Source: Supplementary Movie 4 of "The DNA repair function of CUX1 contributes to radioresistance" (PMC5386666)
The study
The authors examine the protein CUX1, its CUT domains and the DNA glycosylase OGG1 in human cells exposed to radiation, using survival assays, repair assays and live imaging after laser-induced DNA damage.

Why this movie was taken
It accompanies matching movies of CUX1 proteins, to characterise the damage made by the laser. U2OS cells were transfected with a GFP fusion (green), here most likely OGG1-GFP, an enzyme that acts on oxidised bases. Cells were pretreated with Hoechst 33342, then hit with a single line scan of a 405 nm laser; the line is not marked. Single panel, spinning-disk confocal, 40x objective. Methods state one image every 5 s for 5 min; the printed clock runs from 0 to about 5 min 56 s. No scale bar.

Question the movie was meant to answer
Does the distribution of the green protein change after laser micro-irradiation, and if so, where and when?

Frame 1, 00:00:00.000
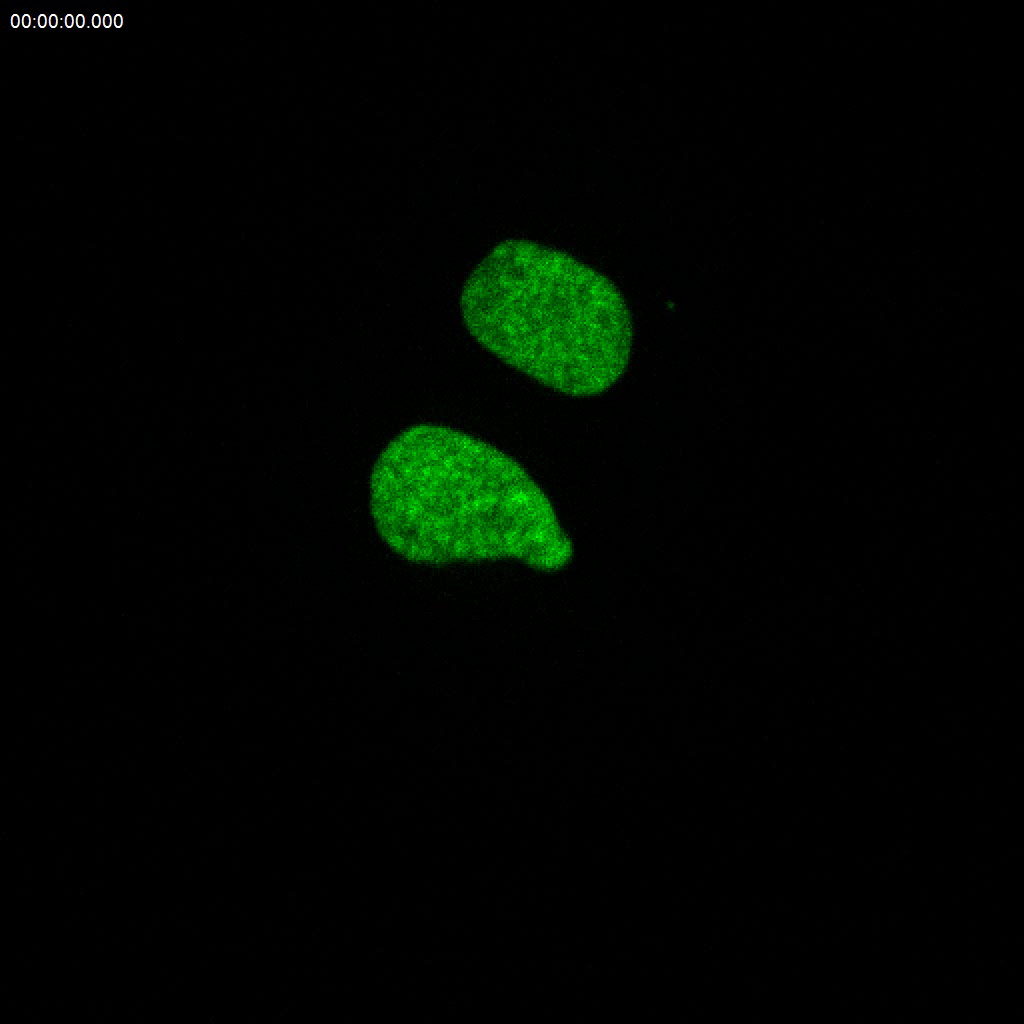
Two U2OS osteosarcoma nuclei hold the GFP fusion, most likely OGG1-GFP, the glycosylase that starts base excision repair of oxidised guanine. From other work, OGG1 slides and hops along DNA, flips 8-oxoguanine into its active site and cuts the base out, leaving an abasic site for APE1, a polymerase and a ligase to process. CUT domains of CUX1 are known to stimulate OGG1, which is why this enzyme is compared with CUX1 proteins. Hoechst bound to DNA absorbs 405 nm light, so a line scan should confine damage to a narrow track, probably a mixture of oxidised bases and strand breaks. If the enzyme binds lesions there, mobile molecules from the rest of the nucleus should accumulate as a stripe.

For now, the protein is spread through the whole of both nuclei, with almost no signal in the cytoplasm, and no line stands out in either. Its fine mottling probably reflects uneven chromatin density and transient DNA binding, plus detector noise. The teardrop-shaped nucleus is somewhat brighter, probably because transient transfection gave it more protein. Both nuclei have smooth, intact outlines. This frame therefore serves as the undisturbed reference, although it cannot show whether the laser has just fired.

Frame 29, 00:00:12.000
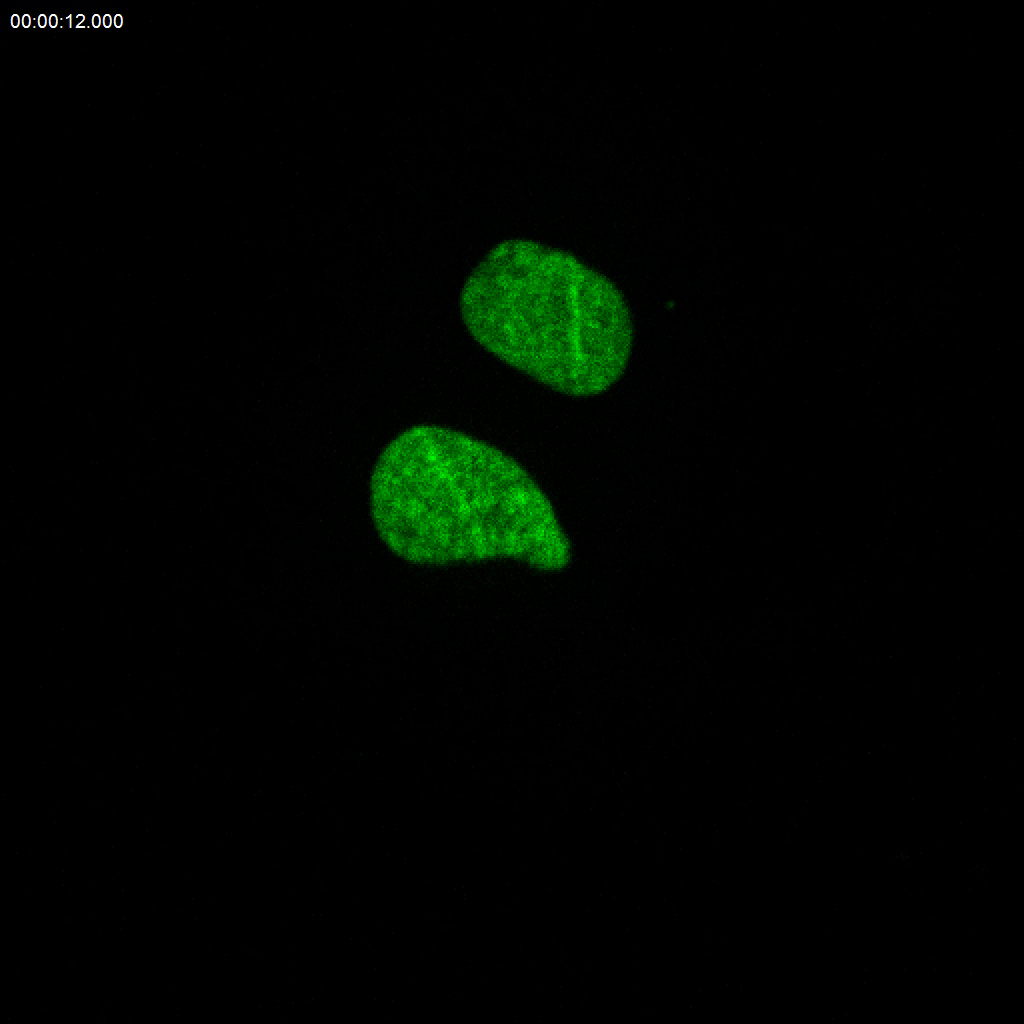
Both nuclei are now concentrating the fusion protein along narrow tracks, most simply because mobile molecules diffuse into the laser-damaged chromatin and are held there by binding. The protein was still evenly mottled at 8 s, so the stripes formed within the next 4 s. That is far too quick for new synthesis, and the first frame was indeed a pre-damage baseline. In other work OGG1 reaches laser-induced lesions within a few seconds, without needing PARP (PMC7664663).

The rounder nucleus has a sharp, nearly straight stripe, about 36% above its flanks. The teardrop nucleus has a fainter diagonal track, about 26% above its flanks, that still runs almost from edge to edge. The tracks differ in direction by about 30°, so each nucleus probably received its own line scan. The weaker track could reflect less damage or a larger free pool. Both nuclei also dim by about 6% overall, which simple redistribution would not cause; bleaching or a focus or lamp change is more likely. Depletion of nearby free protein may add to the dark flanks.

If this is OGG1, the likely targets are oxidised guanines, although the stripe identifies neither the lesion nor base excision, and recruitment through other factors is possible. Strong 405 nm light can also convert Hoechst to a green-emitting form (PMC6392149), so part of this first sharp line may not be protein.

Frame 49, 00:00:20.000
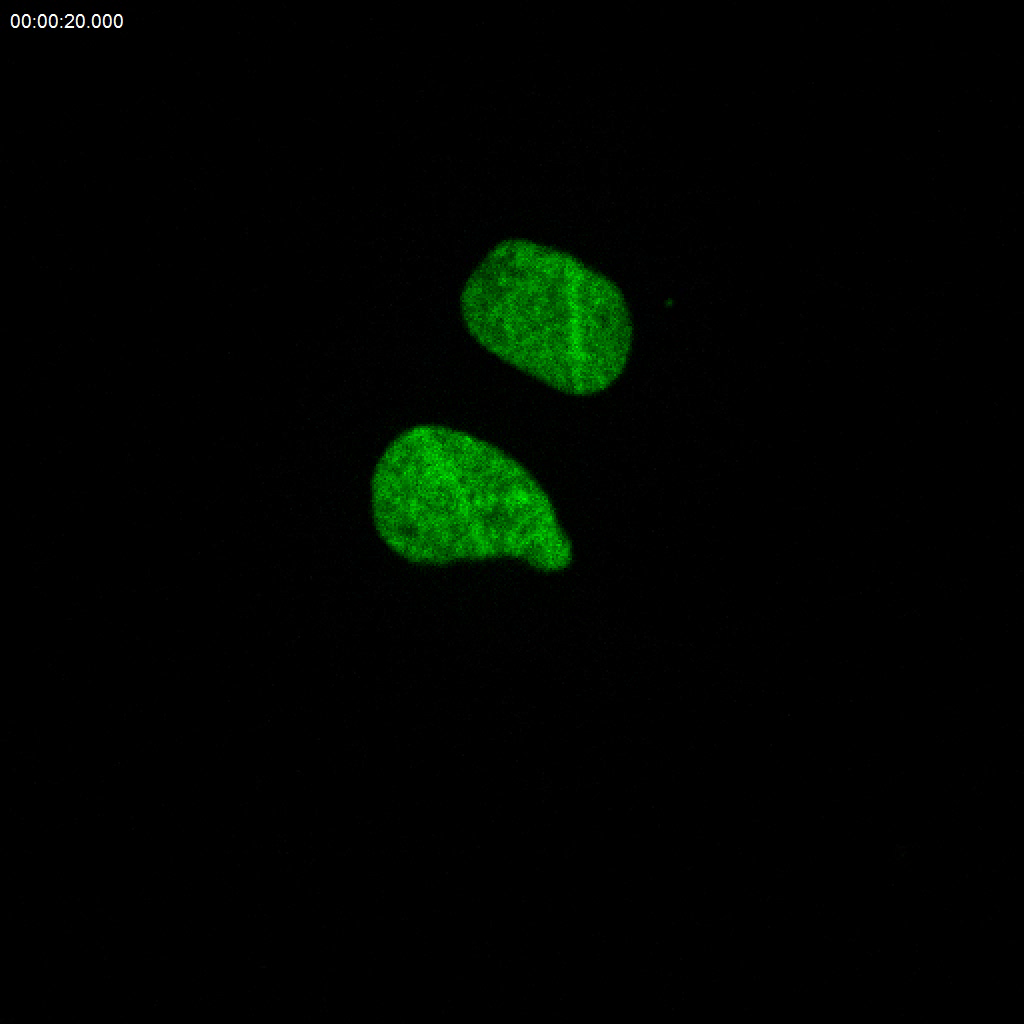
The damaged chromatin keeps gathering the fusion protein while the protein spreads into a wider, softer zone. In the rounder nucleus the stripe broadens by about 40% from 12 to 20 s, its peak rises from about 36% to 45% above the flanks, and the total excess grows by more than half, so capture is still outpacing release. The teardrop nucleus's diagonal track broadens equally but does not gain in height, staying near 25%; it looks fainter by eye because that nucleus is brighter and more coarsely mottled. Both nuclei keep their outlines, so gross nuclear movement does not explain the widening.

In other cells, PARP1 signalling relaxes laser-damaged chromatin, and marked chromatin domains expand within seconds to minutes (PMC12913851), which would carry bound protein outward. That is a plausible cause here, as is repeated release and rebinding on flanking, less damaged DNA once the central sites fill.

The growing total argues that most of the stripe is protein, because Hoechst photoproduct would be made mainly during the laser pulse. It does not show that bases are being excised.

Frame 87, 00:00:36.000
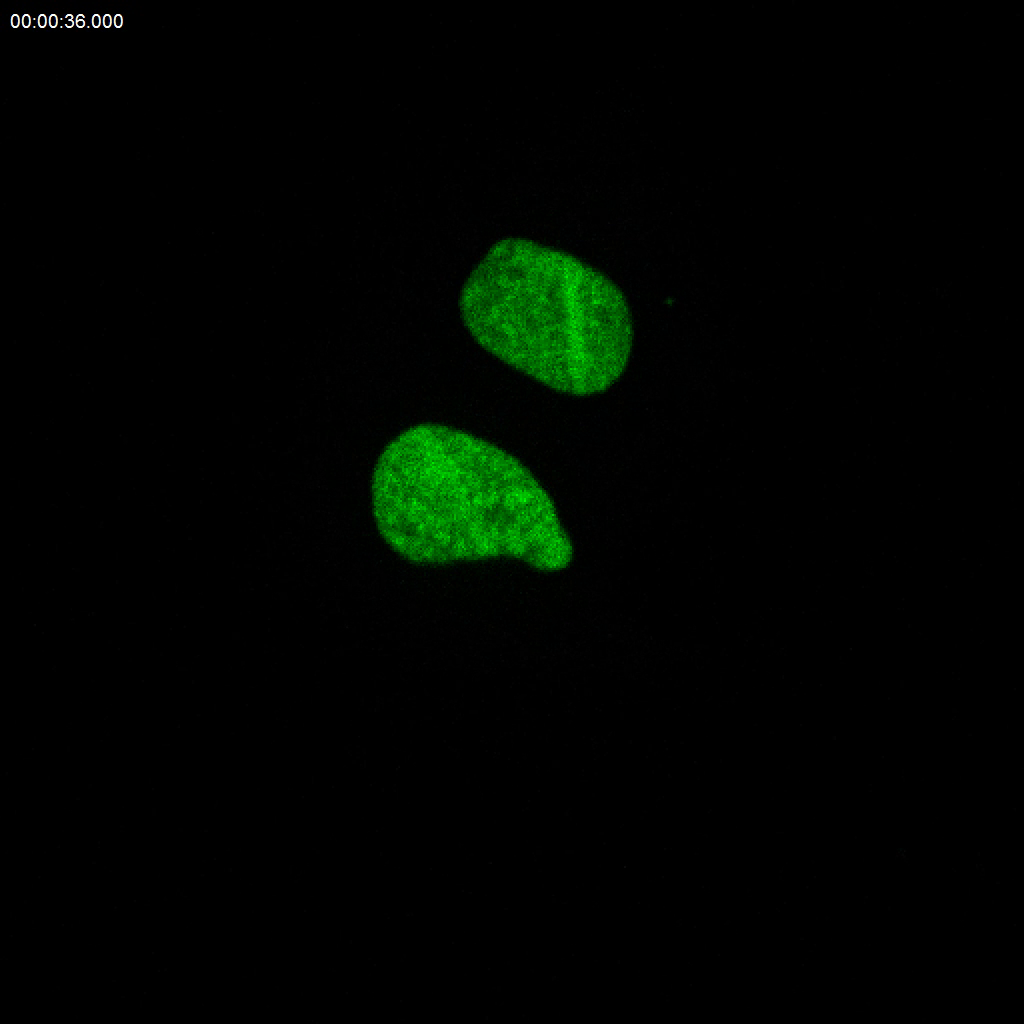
The rounder nucleus now holds the fusion protein at its damaged chromatin at a steady peak, while the bound zone goes on widening. From 20 to 36 s the stripe stays in place, its peak stays between 40 and 45% above the flanks, and its width grows by about a fifth, so total bound protein still rises by roughly a quarter. The fastest phase was the first few seconds; since then, arrival still slightly exceeds release, with the gain going into flanking chromatin. A steady peak need not mean the same molecules stay bound.

A zone that widens and gains protein fits continued binding and chromatin expansion better than Hoechst photoproduct alone, which should stay where the laser made it.

The teardrop nucleus still holds protein along its whole diagonal track, but the peak falls from about 25% to 20% above the flanks as the track broadens by nearly half. The total excess does not fall, so this early fading is mainly spreading rather than loss. Its high, mottled background makes the track look like a vague enrichment in the broad end.

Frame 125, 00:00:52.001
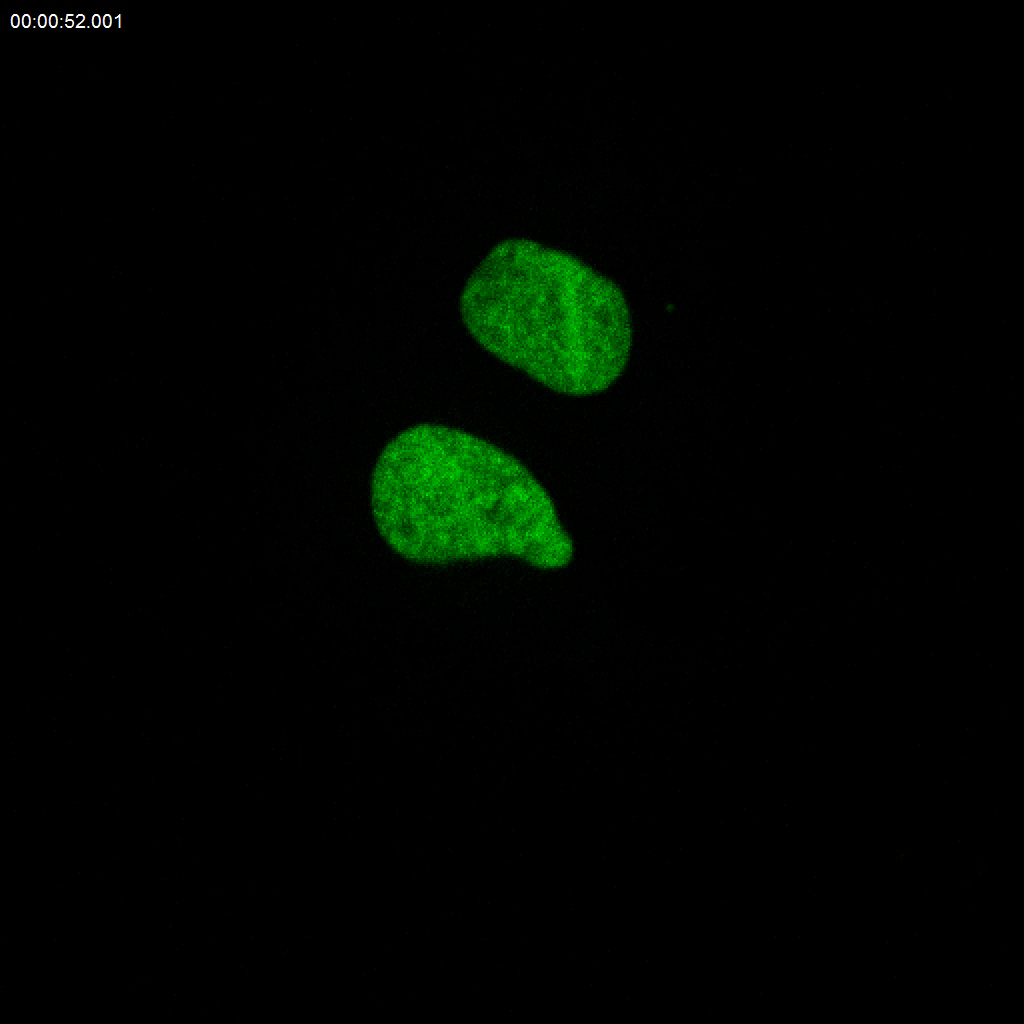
The rounder nucleus's damaged chromatin has reached its fullest load of the fusion protein and may now be starting to lose it. The stripe keeps its place and length, and its peak stays near 40 to 45% above the flanks through 48 s in a zone nearly twice as wide as at 12 s. At 52 s it falls to about 38%, slightly below any value since 12 s.

If this fall continues, release is beginning to outpace capture. For OGG1, that could mean fewer oxidised bases are accessible, or that the enzyme is being displaced from its abasic product, which APE1 promotes in biochemical assays. Continued chromatin loosening could also dilute the bound protein. Uniform bleaching would dim stripe and nucleoplasm together, so it would not lower their relative contrast.

The teardrop nucleus's track drops from about 20% to 16% above its flanks while widening to more than twice its first width, so its protein is still spreading into neighbouring chromatin and is getting hard to tell from the mottling by eye. Fading alone would not prove repair.

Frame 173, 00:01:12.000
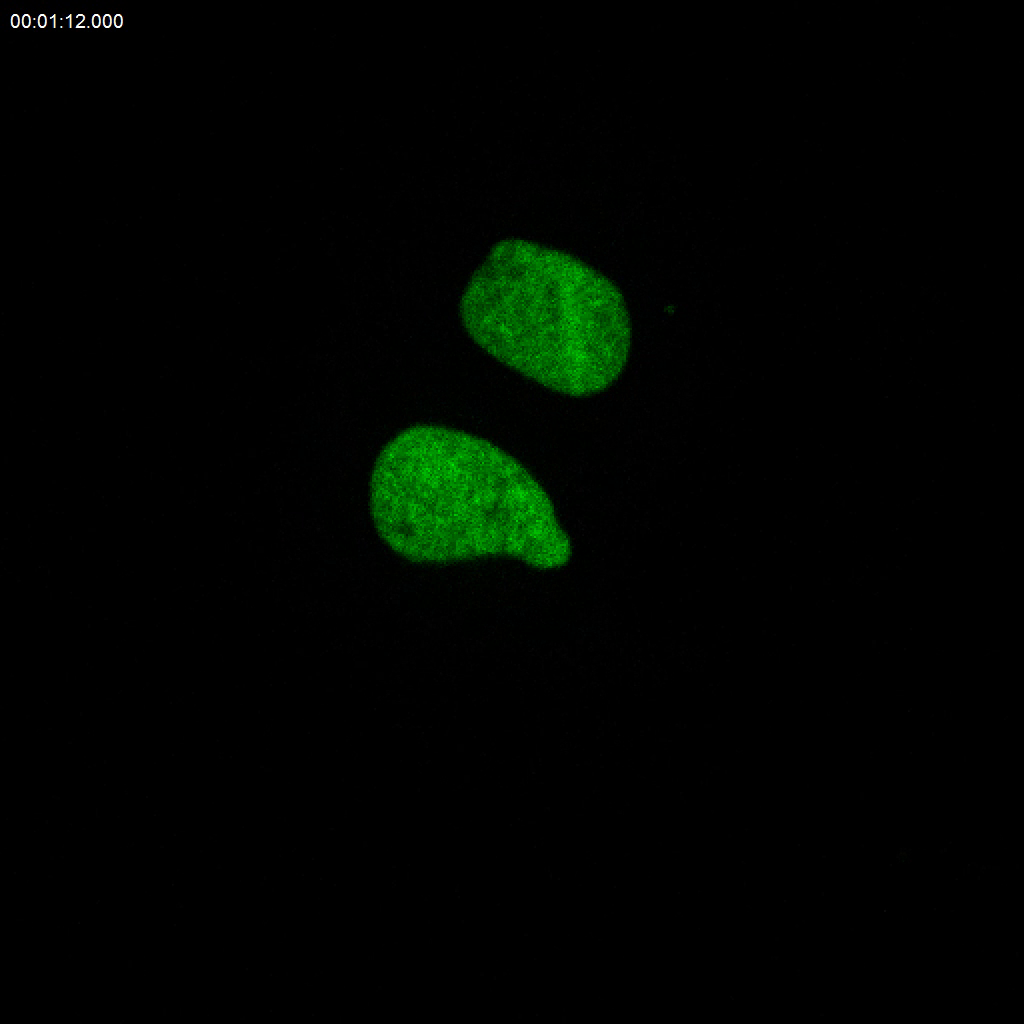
The rounder nucleus keeps much of the fusion protein on its damaged chromatin a full minute after the stripe formed, but a slow loss has begun. The stripe stays in place as a soft band about 36% above the flanks at 72 s, against roughly 44% at 48 s, and has not returned to its earlier level since 52 s.

A freely diffusing protein of this size would probably even out across the nucleus within seconds, so the lasting band implies that binding sites still capture molecules, even if each stays only briefly. If this is OGG1, remaining oxidised bases or abasic products could provide those sites; after oxidant treatment in other cells, the time OGG1 stays on chromatin follows the removal of 8-oxoguanine (PMC7664663). Residual Hoechst photoproduct could contribute a little.

The teardrop nucleus also still holds some protein along its diagonal, but the excess falls from about 16% to 11% in a track now so broad that the eye loses it in the mottling. Both nuclei dim by about 5% together. Their similar drop at 12 s recovered by 36 s, so a focus or lamp change explains this at least as well as bleaching.

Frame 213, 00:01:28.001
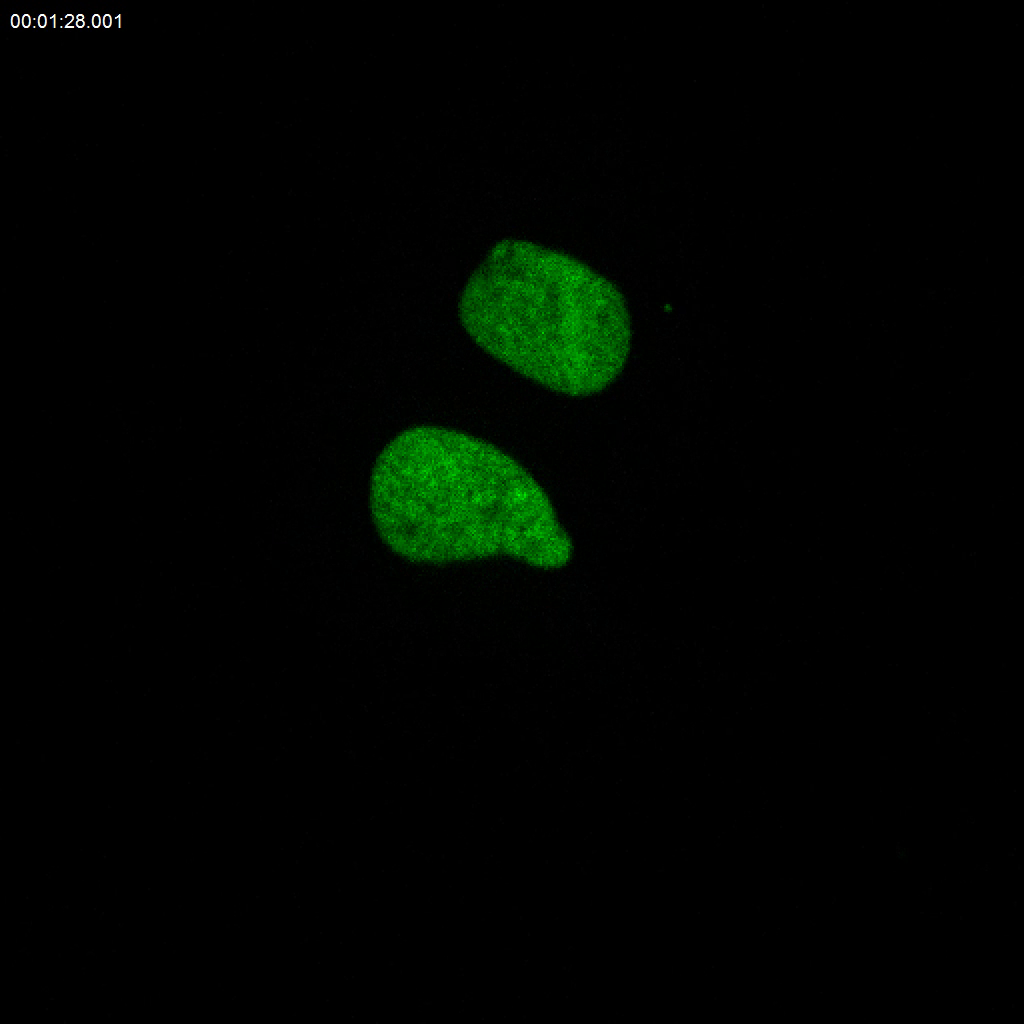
The damaged chromatin in the rounder nucleus continues to hold the fusion protein, with a slow net loss. From 72 to 88 s the soft band keeps its place and width, and its excess over the flanks eases from about 36% to 33%, extending the decline from the peak of about 45%. There is no renewed recruitment. Release therefore slightly exceeds capture some 75 s after the stripe formed, although the change within these 16 s alone is small.

Both nuclei dim together by a few per cent. If bound OGG1 exchanges with a free pool, bleaching would fade both populations alike and leave the relative excess unchanged, so it cannot account for the falling contrast. A fixed Hoechst photoproduct could contribute to the remaining band; only a no-GFP control or photobleaching recovery would settle how much.

The teardrop nucleus keeps a faint, broad remainder of its track, about 10% above the flanks when read along its whole length, though single spots are lost in the mottling. Its darker pockets stay in place, probably marking regions such as nucleoli or compact chromatin that hold less of the protein.

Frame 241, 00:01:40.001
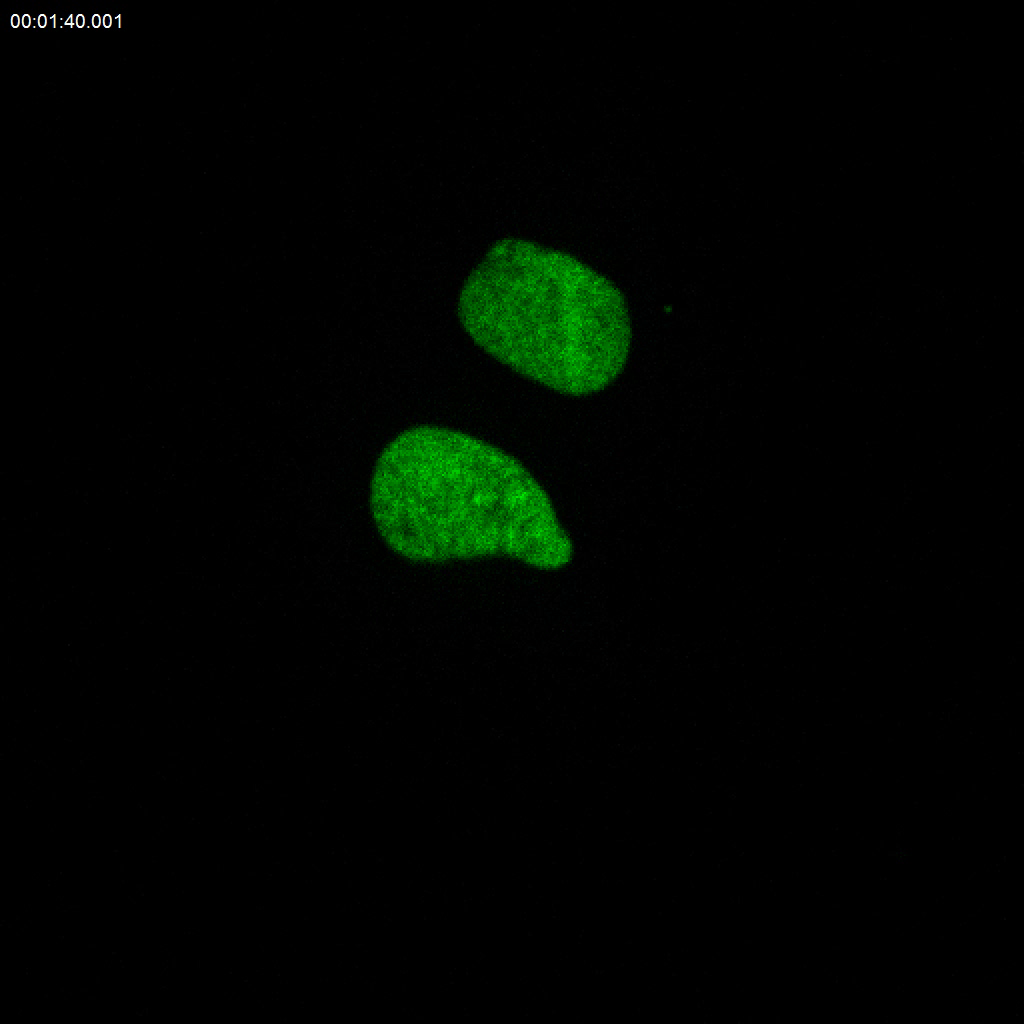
The damaged chromatin in the rounder nucleus still holds the fusion protein with no clear gain or loss over these 12 s. The soft band keeps its place and width from 88 to 100 s, about 33% above the flanks throughout. Nearly 90 s after the stripe formed it retains roughly three quarters of its peak contrast, so net release is slow. If this is OGG1, that fits a pool of lesions or abasic products that outlasts the fast recruitment phase, but the band cannot show whether any bases have been cut out.

The teardrop nucleus may keep a faint, broad excess along its former diagonal, nearly 10%, which now rivals its natural unevenness. The outer of its brighter patches near the tapering end recurs in the same place, so it is probably real nuclear structure rather than detector noise, though nothing ties it to damage.

Both nuclei brighten together by about 5%, reversing the preceding dimming. Much of that dimming was therefore a change of focus or illumination, not bleaching or loss of protein.

